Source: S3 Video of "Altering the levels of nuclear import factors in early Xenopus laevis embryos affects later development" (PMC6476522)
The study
The authors inject mRNA for nuclear transport factors into early Xenopus laevis embryos, often into only one of the two cells at the two-cell stage so that the other half serves as an internal control, and follow later development. NTF2 is a nuclear import factor for Ran.

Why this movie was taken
It compares control and NTF2-injected embryos at the neurula stage. Four whole embryos share one field. Top two (controls): one blastomere of the two-cell embryo received red dextran and H2B-GFP mRNA. Bottom two: one blastomere received NTF2 mRNA, red dextran and H2B-GFP mRNA. Red fluorescence (dextran tracer) and green fluorescence (H2B-GFP, a histone label made from the injected mRNA) mark the injected side; these images appear only at the beginning and end. The rest is brightfield, one image every 5 min, at 22°C. Embryos are described as 22 hpf neurulae; stated total length is 4.5 h. No clock or scale bar is visible in the first and last frames.

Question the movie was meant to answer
How do the shape and surface of the embryos change over time, and how do the injected and uninjected sides compare in control and NTF2 embryos?

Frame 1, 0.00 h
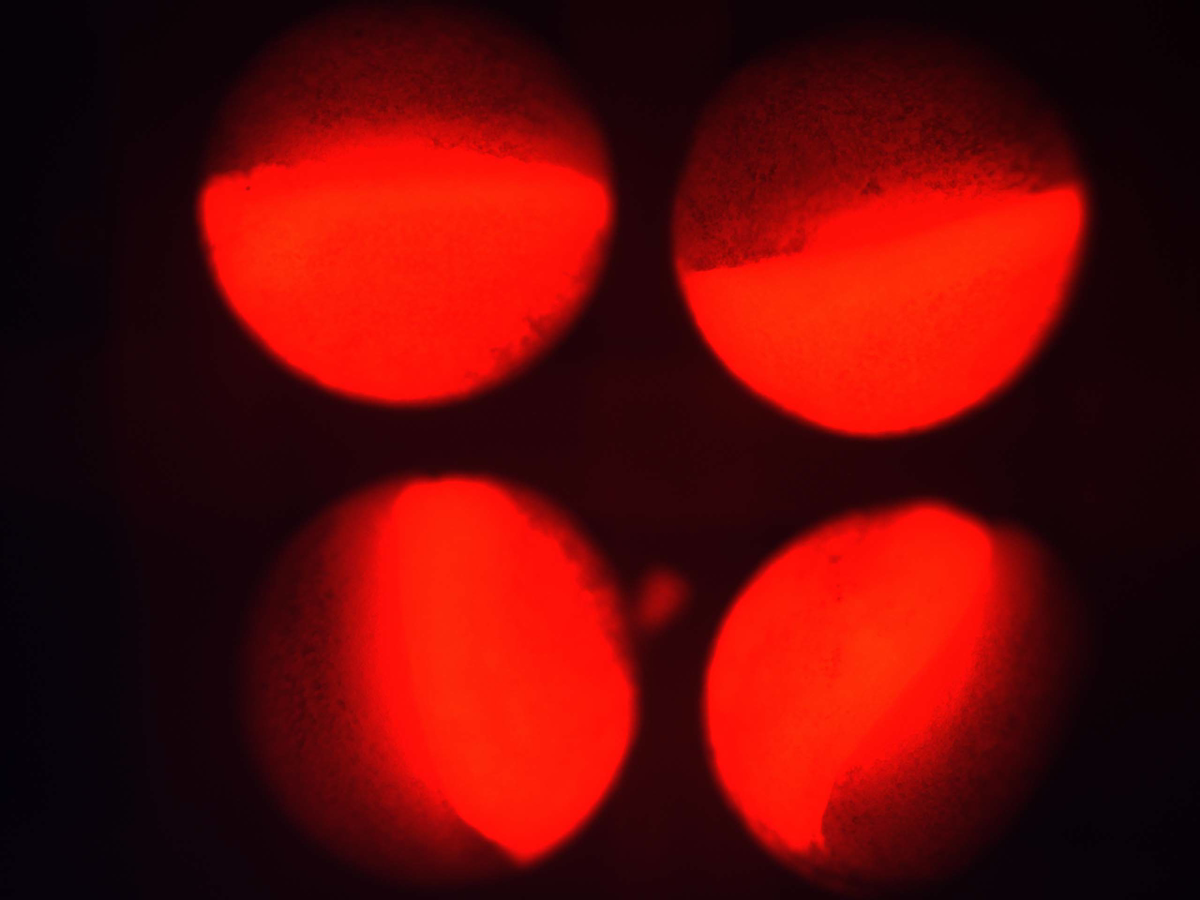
Each embryo is a ball of several tissues preparing to become an elongated, bilateral body. Ectoderm covers it; the dorsal ectoderm thickens into the neural plate, with notochord and somite precursors beneath. In normal *Xenopus* neurulation, neural plate cells narrow apically and converge toward the midline, so the folds rise and close into a tube while the body axis lengthens. Each half can serve as the other's control because the first cleavage usually, though not always, approximates the left-right midline.

NTF2 carries Ran-GDP into nuclei. In earlier work, excess NTF2 reduced import of large cargo and nuclear size, so the experiment asks whether altering transport on one side disturbs tissue shaping or surface integrity there.

At the start, all four embryos are rounded and intact. Dextran, too large to pass through gap junctions, fills roughly half of each and stops at a fairly sharp, locally ragged border, showing that descendants of the injected blastomere have stayed largely together, with limited mixing. Faint signal across the other half is probably scattered light or yolk autofluorescence. The tracer marks lineage, not NTF2 activity, and the controls and NTF2 embryos show no obvious difference in integrity yet. Neural folds and nuclei cannot be judged in this channel.

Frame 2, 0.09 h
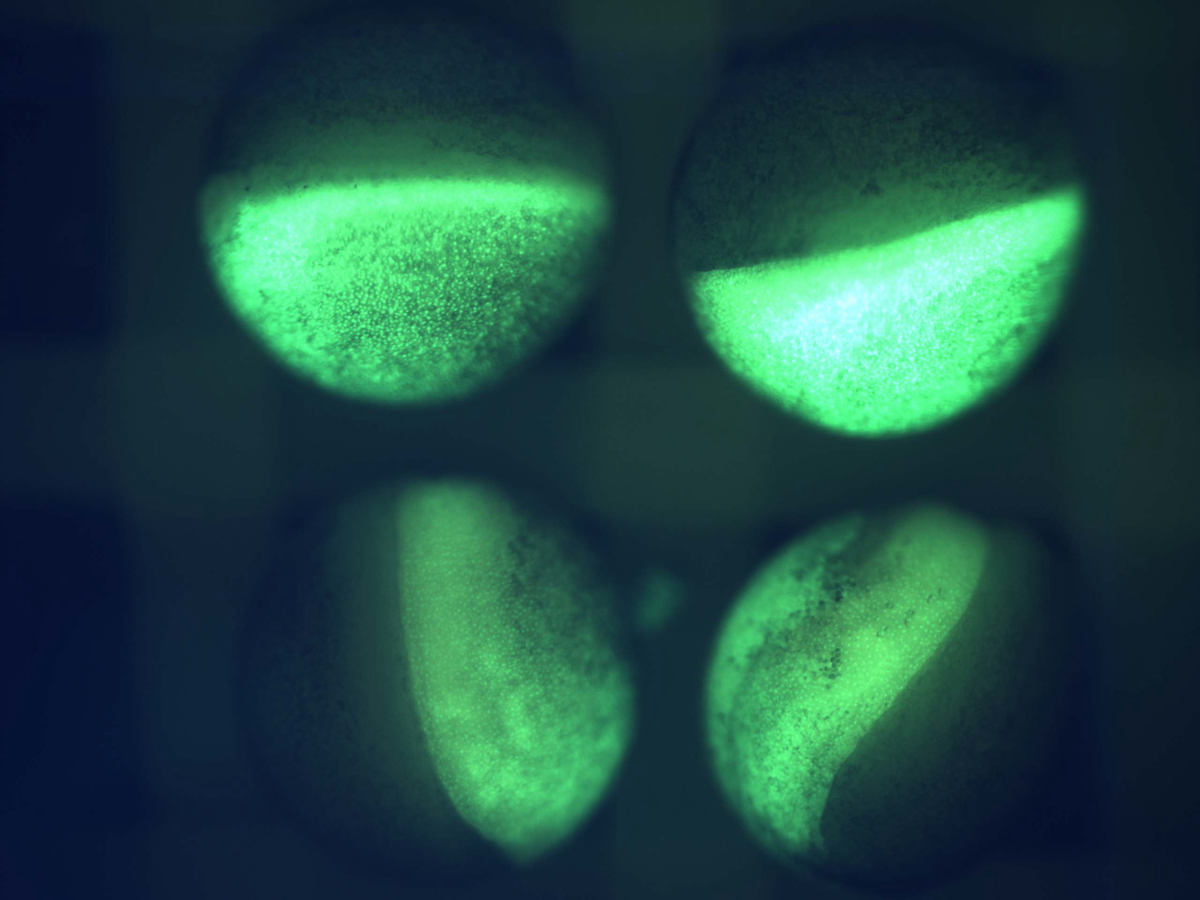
No change in embryo form is evident: this is the same stage seen through H2B-GFP instead of dextran. Descendants of the injected blastomere have translated the mRNA, and the resulting histone has entered nuclei and joined chromatin, visible as fine, closely spaced puncta across the labelled halves. NTF2-injected cells show these puncta too, so their nuclei have not wholly failed to take up histone.

The NTF2 embryos look dimmer, but mRNA dose, translation, orientation, focus or pigment could explain that as readily as altered import, and nuclear size cannot be measured here. Their smoother strip beside the lineage border, flanked by darker, mottled tissue, may be neural plate next to pigmented or disturbed ectoderm.

The GFP border is crisper and smoother than dextran's, so the raggedness noted earlier was probably partly scattered light, and little mixing has occurred at the surface.

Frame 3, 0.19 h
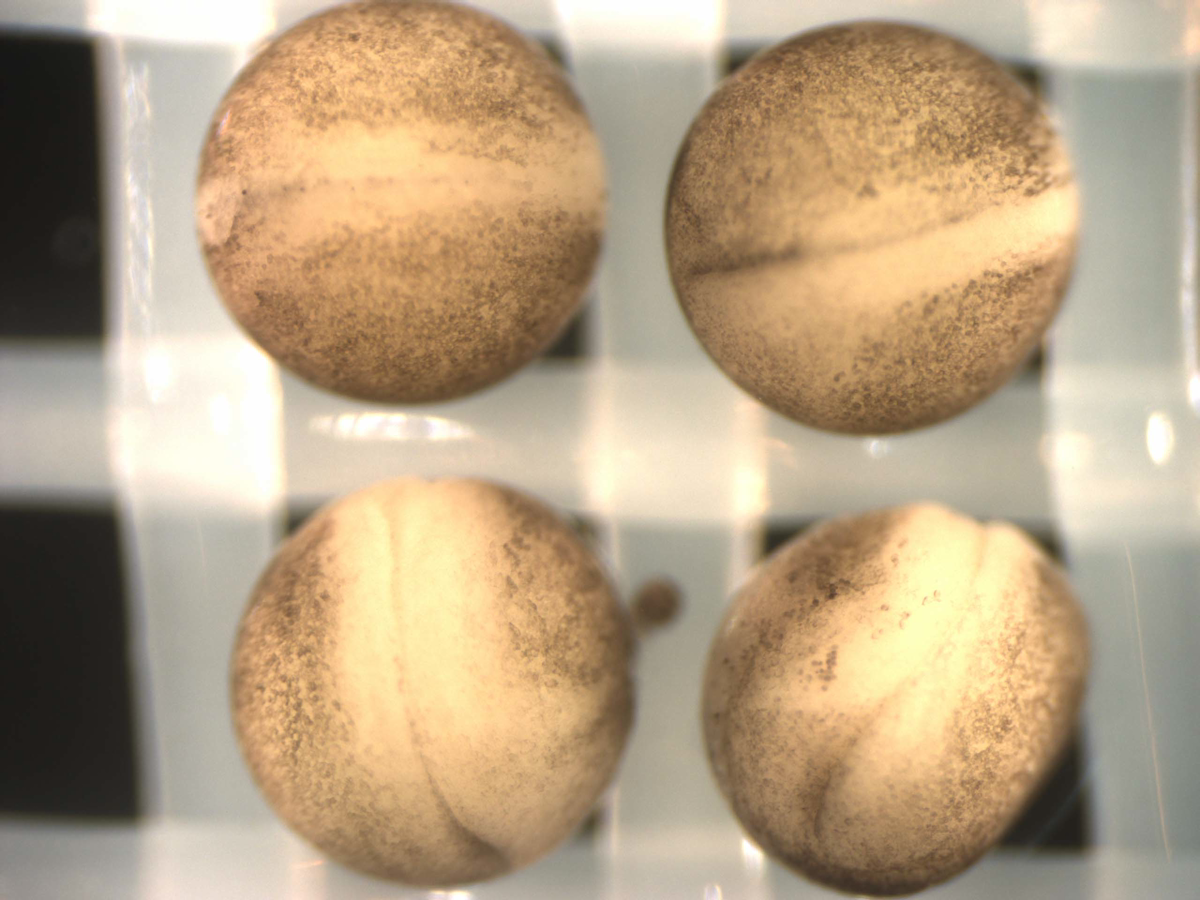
The embryos have not measurably changed shape in these few minutes, but brightfield shows that all four are already forming a dorsal axis. Each has a pale dorsal band with a midline groove or seam, probably where the neural folds are meeting. The H2B-GFP border follows this line closely in every embryo, so first cleavage did approximate the left-right midline and each embryo has a usable internal control.

In both NTF2 embryos, pale tissue extends farther from the midline on the injected side, and pigmented ectoderm is patchier there. Slower convergence of the neural plate or folds could explain this, but so could tilt or uneven maternal pigment; one control is also somewhat lopsided. One NTF2 embryo already carries, on its injected side, a cluster of separate dark round cells and several ring- or crescent-like spots, so any rounding there predates filming.

The dark flecks in GFP coincide with isolated pigmented cells, which probably screen the fluorescence. Pigment is therefore a weak explanation for the dimmer GFP in the pale NTF2 tissue.

The NTF2 epithelium shows no evident breach. The one sharp discontinuity is in a control: a smooth, unpigmented patch with a dark edge, about a sixth of the embryo's diameter long, caps one end of its axis. It could be exposed deeper tissue, a blister or overlying debris.

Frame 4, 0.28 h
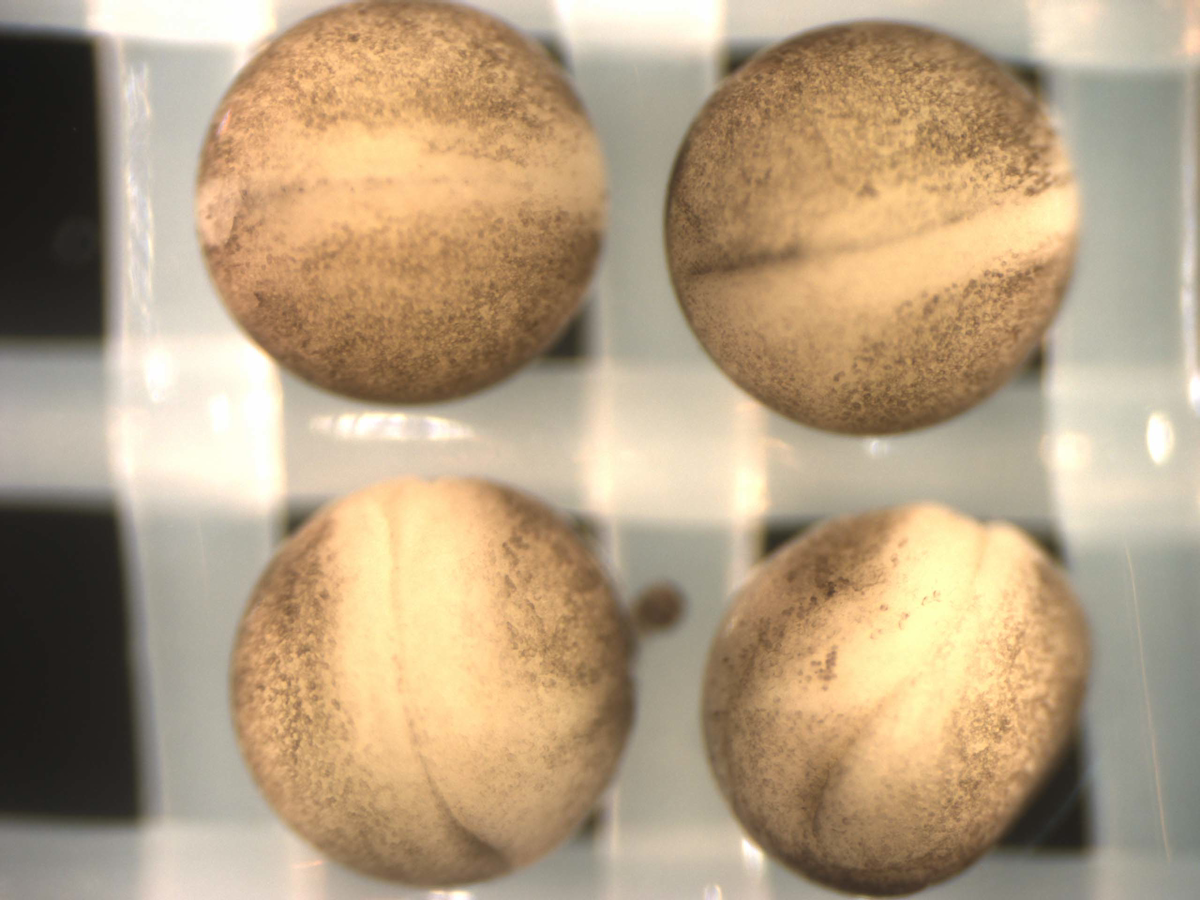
None of the four embryos visibly changed shape in these five minutes. The dorsal seams hold their course, and the pigmented cell clusters beside the neural tissue keep their arrangement, so the surface epithelium is neither flowing nor tearing at a rate this interval can resolve. This fits the late neurula: the folds already appear to meet along much of the midline, and convergence and axis elongation usually add up over tens of minutes to hours through many small cell shape changes and rearrangements.

The broader pale region and patchy pigment on the injected side of the NTF2 embryos also persist, so they are not a momentary surface contraction. Because the embryos have not turned, tilt and uneven maternal pigment remain possible explanations. If convergence really lags there, the pale region should stay wide while the uninjected side narrows.

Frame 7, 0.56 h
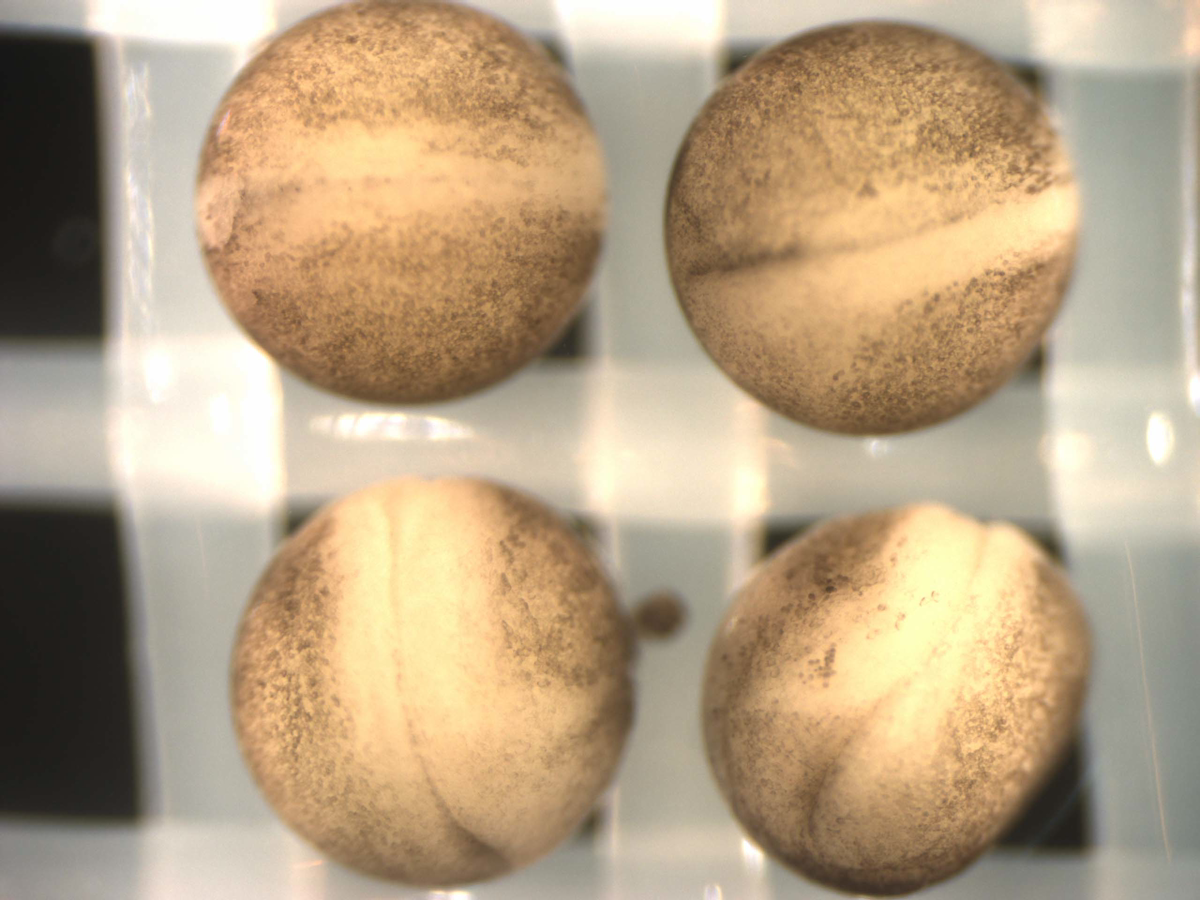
The dorsal surface is already converging and extending in all four embryos, although their outlines stay round. Over these 17 minutes, surface pigment marks spread apart along the axis by about 1% and draw together across it by about 1-3%. The movement is small, but it points the same way, along each embryo's own axis, in embryos lying at different angles. A focus change or stage drift would not do that. Cells of the dorsal tissue are probably intercalating toward the midline, which makes the tissue longer and narrower. The round outline suggests that the vitelline envelope, if still present, confines the lengthening axis to wrapping around the sphere.

Convergence is strongest in the NTF2 embryo with a small round body at its flank, at almost 3% on its injected side. Its injected half is therefore not stalled. In the other NTF2 embryo, the whole dorsal surface also shifts toward the injected side, probably a slight roll, which makes its two sides harder to compare.

Clusters of pigmented cells on the injected side keep their neighbours while they move, so the epithelium travels as a sheet. The broader pale region there probably arose before filming, through earlier morphogenesis or pigment inheritance. No tear or cell loss opens on the injected sides.

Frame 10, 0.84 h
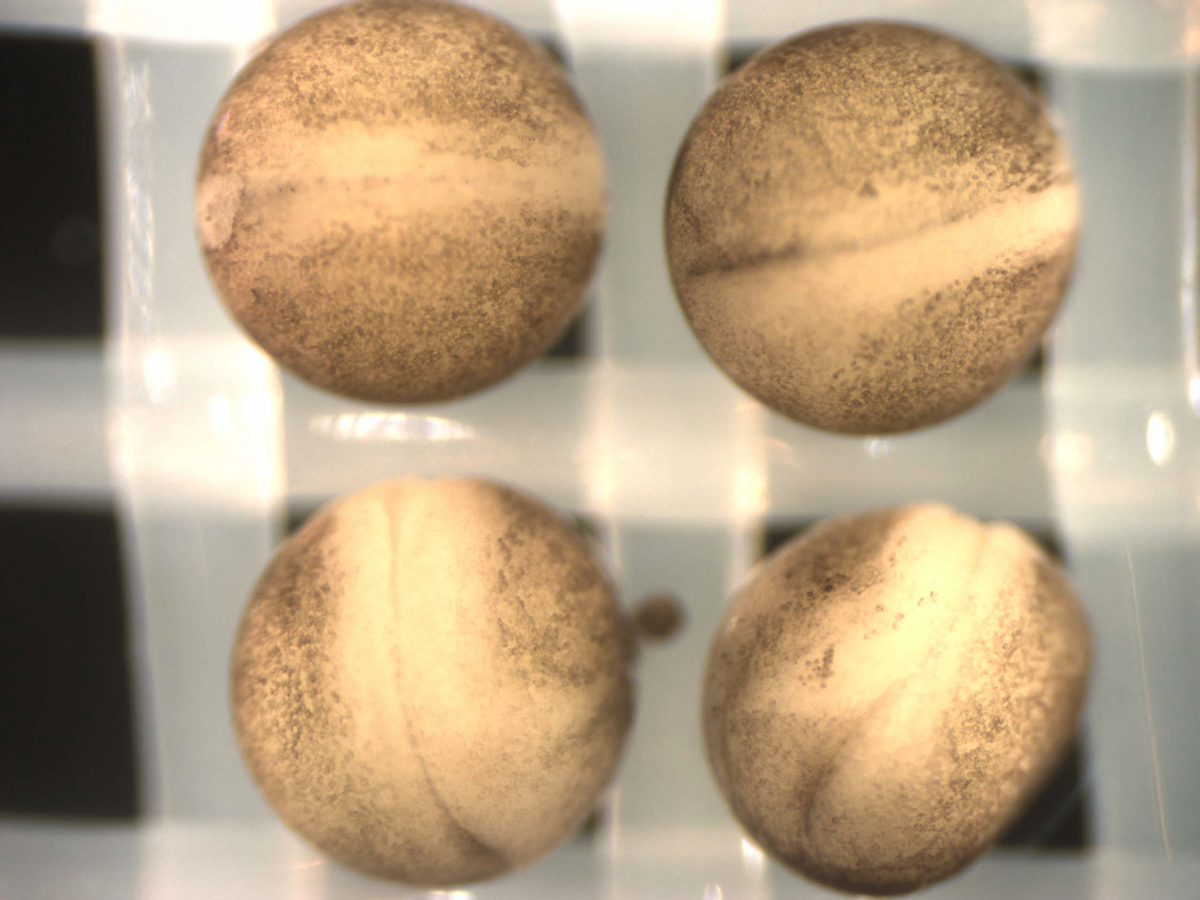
Convergent extension continues at much the same pace. Since brightfield began, about 40 minutes ago, the central dorsal surface has lengthened by roughly 2-3% along the axis in every embryo and narrowed by about 2-6%, while the outlines remain round. In the NTF2 embryo with the flank body, the pigmented cells bordering the injected-side pale tissue have moved toward the midline by about 2% of the embryo's diameter.

The pigmented ectoderm is probably being carried dorsally as the neural tissue narrows. In *Xenopus*, surface ectoderm is mechanically coupled to the neural plate, whose shaping drives its movement (PMC9340557). Deeper notochord and somite cells may also contribute, but brightfield shows only the surface.

The controls move in the same way, so the process itself is not specific to NTF2, and neither NTF2 embryo shows its injected side narrowing less than the other. Individual pigmented cells keep the same neighbours as they travel, without visible shedding or tearing. The midline groove is still distinct along most of the axis in the NTF2 embryo with the flank body, with only a hint of shallowing near the middle.

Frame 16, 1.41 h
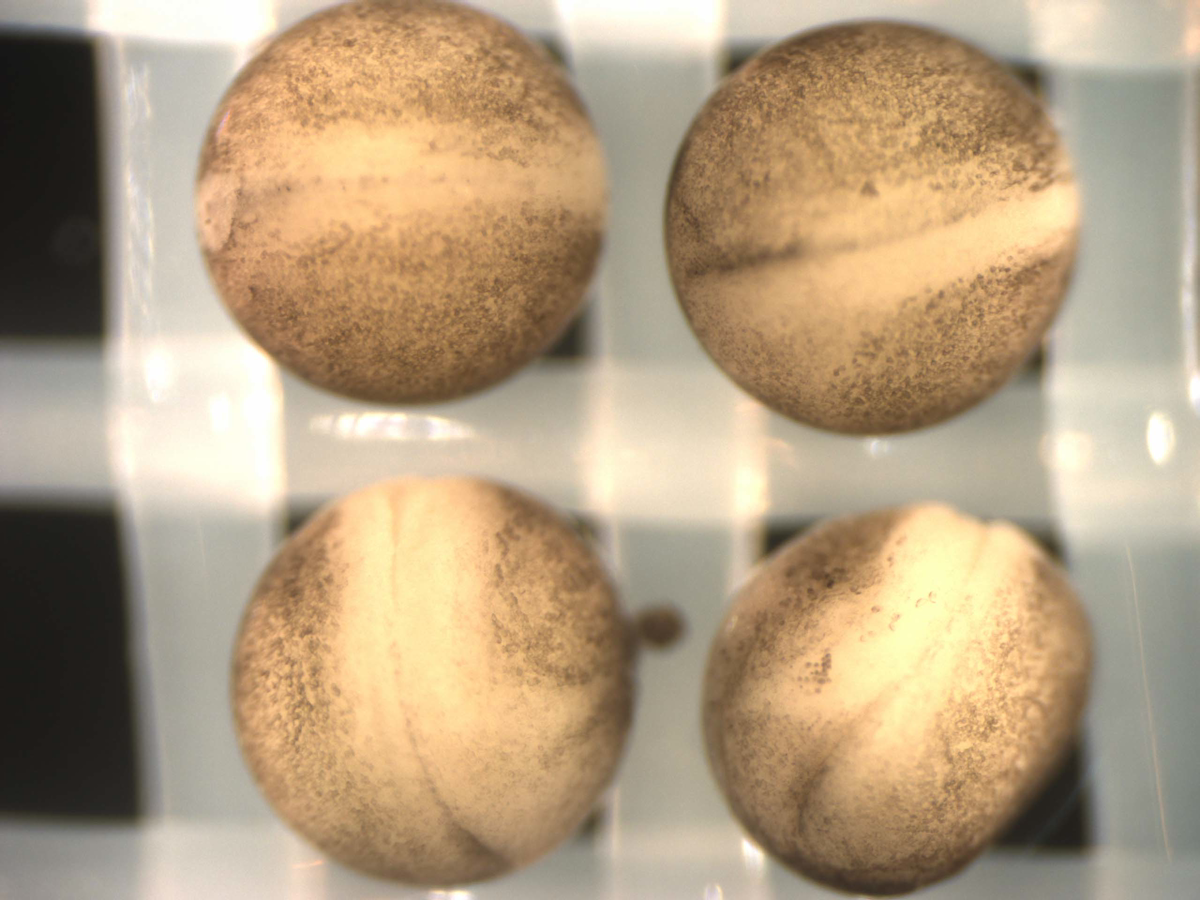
The dorsal tissues of all four embryos keep converging toward the midline and lengthening along it, within bodies that stay round. Over these 34 minutes, the surface stretches by about 2-3% along the axis and narrows by 1-4%, again most strongly in the NTF2 embryo with the flank body. Both sides of that embryo narrow, the injected side slightly more, so a lag in convergence there is not supported.

The midline groove in the same embryo begins to shallow in the middle of the axis, while a crisp crease remains toward one end and a dark seam toward the other. The folds are probably joining and smoothing over there. The small round body beside it was already present, so it is not evidence of new shedding.

In the other NTF2 embryo, the cluster of dark round cells and the ring-like spots near the midline drift together with the surrounding sheet and keep their arrangement. The cells were separate from the start, so they are not newly rounding or loosening. The sheet slides partly along the axis and partly toward the injected side, through tissue flow, a slow roll of the embryo, or both. No hole has opened.

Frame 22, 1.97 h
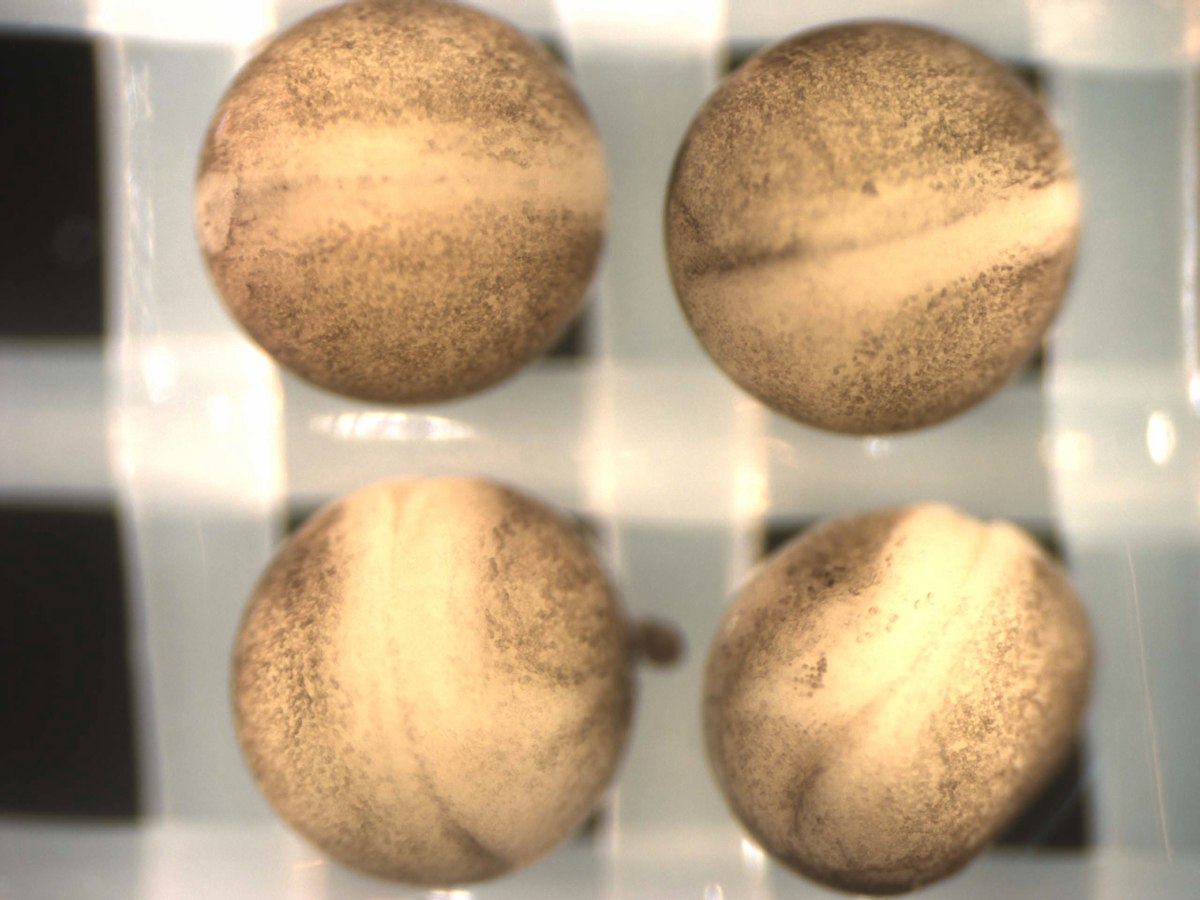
The fold junction in one NTF2 embryo is clearly remodelling: its midline groove loses much of its contrast along the upper and middle axis, leaving a short crease at one end and a dark, slightly broken seam at the other. The loss is regional and gradual, while nearby pigmented cells stay sharp, so a shallowing groove is more likely than a focus change. Brightfield cannot show whether the neural tube has closed beneath it.

The tissue on both sides converges as this happens. The pigmented border on the injected side has now moved toward the midline by about 5% of the embryo's diameter since brightfield began, and that side narrows by another 4% in these 34 minutes, against about 3% on the uninjected side. The controls also converge and lengthen, more gently, by 1-2%.

In the other NTF2 embryo, the pigmented cluster keeps its individual cells and moves with the sheet, so there is no sign that they are losing contact.

The small body beside the first NTF2 embryo creeps along the flank and now looks two-lobed. It does not follow the ectoderm beneath it, which is moving toward the midline and the opposite end of the axis. It is therefore probably loose material or previously extruded cells resting on the embryo, not a tethered part of the sheet.

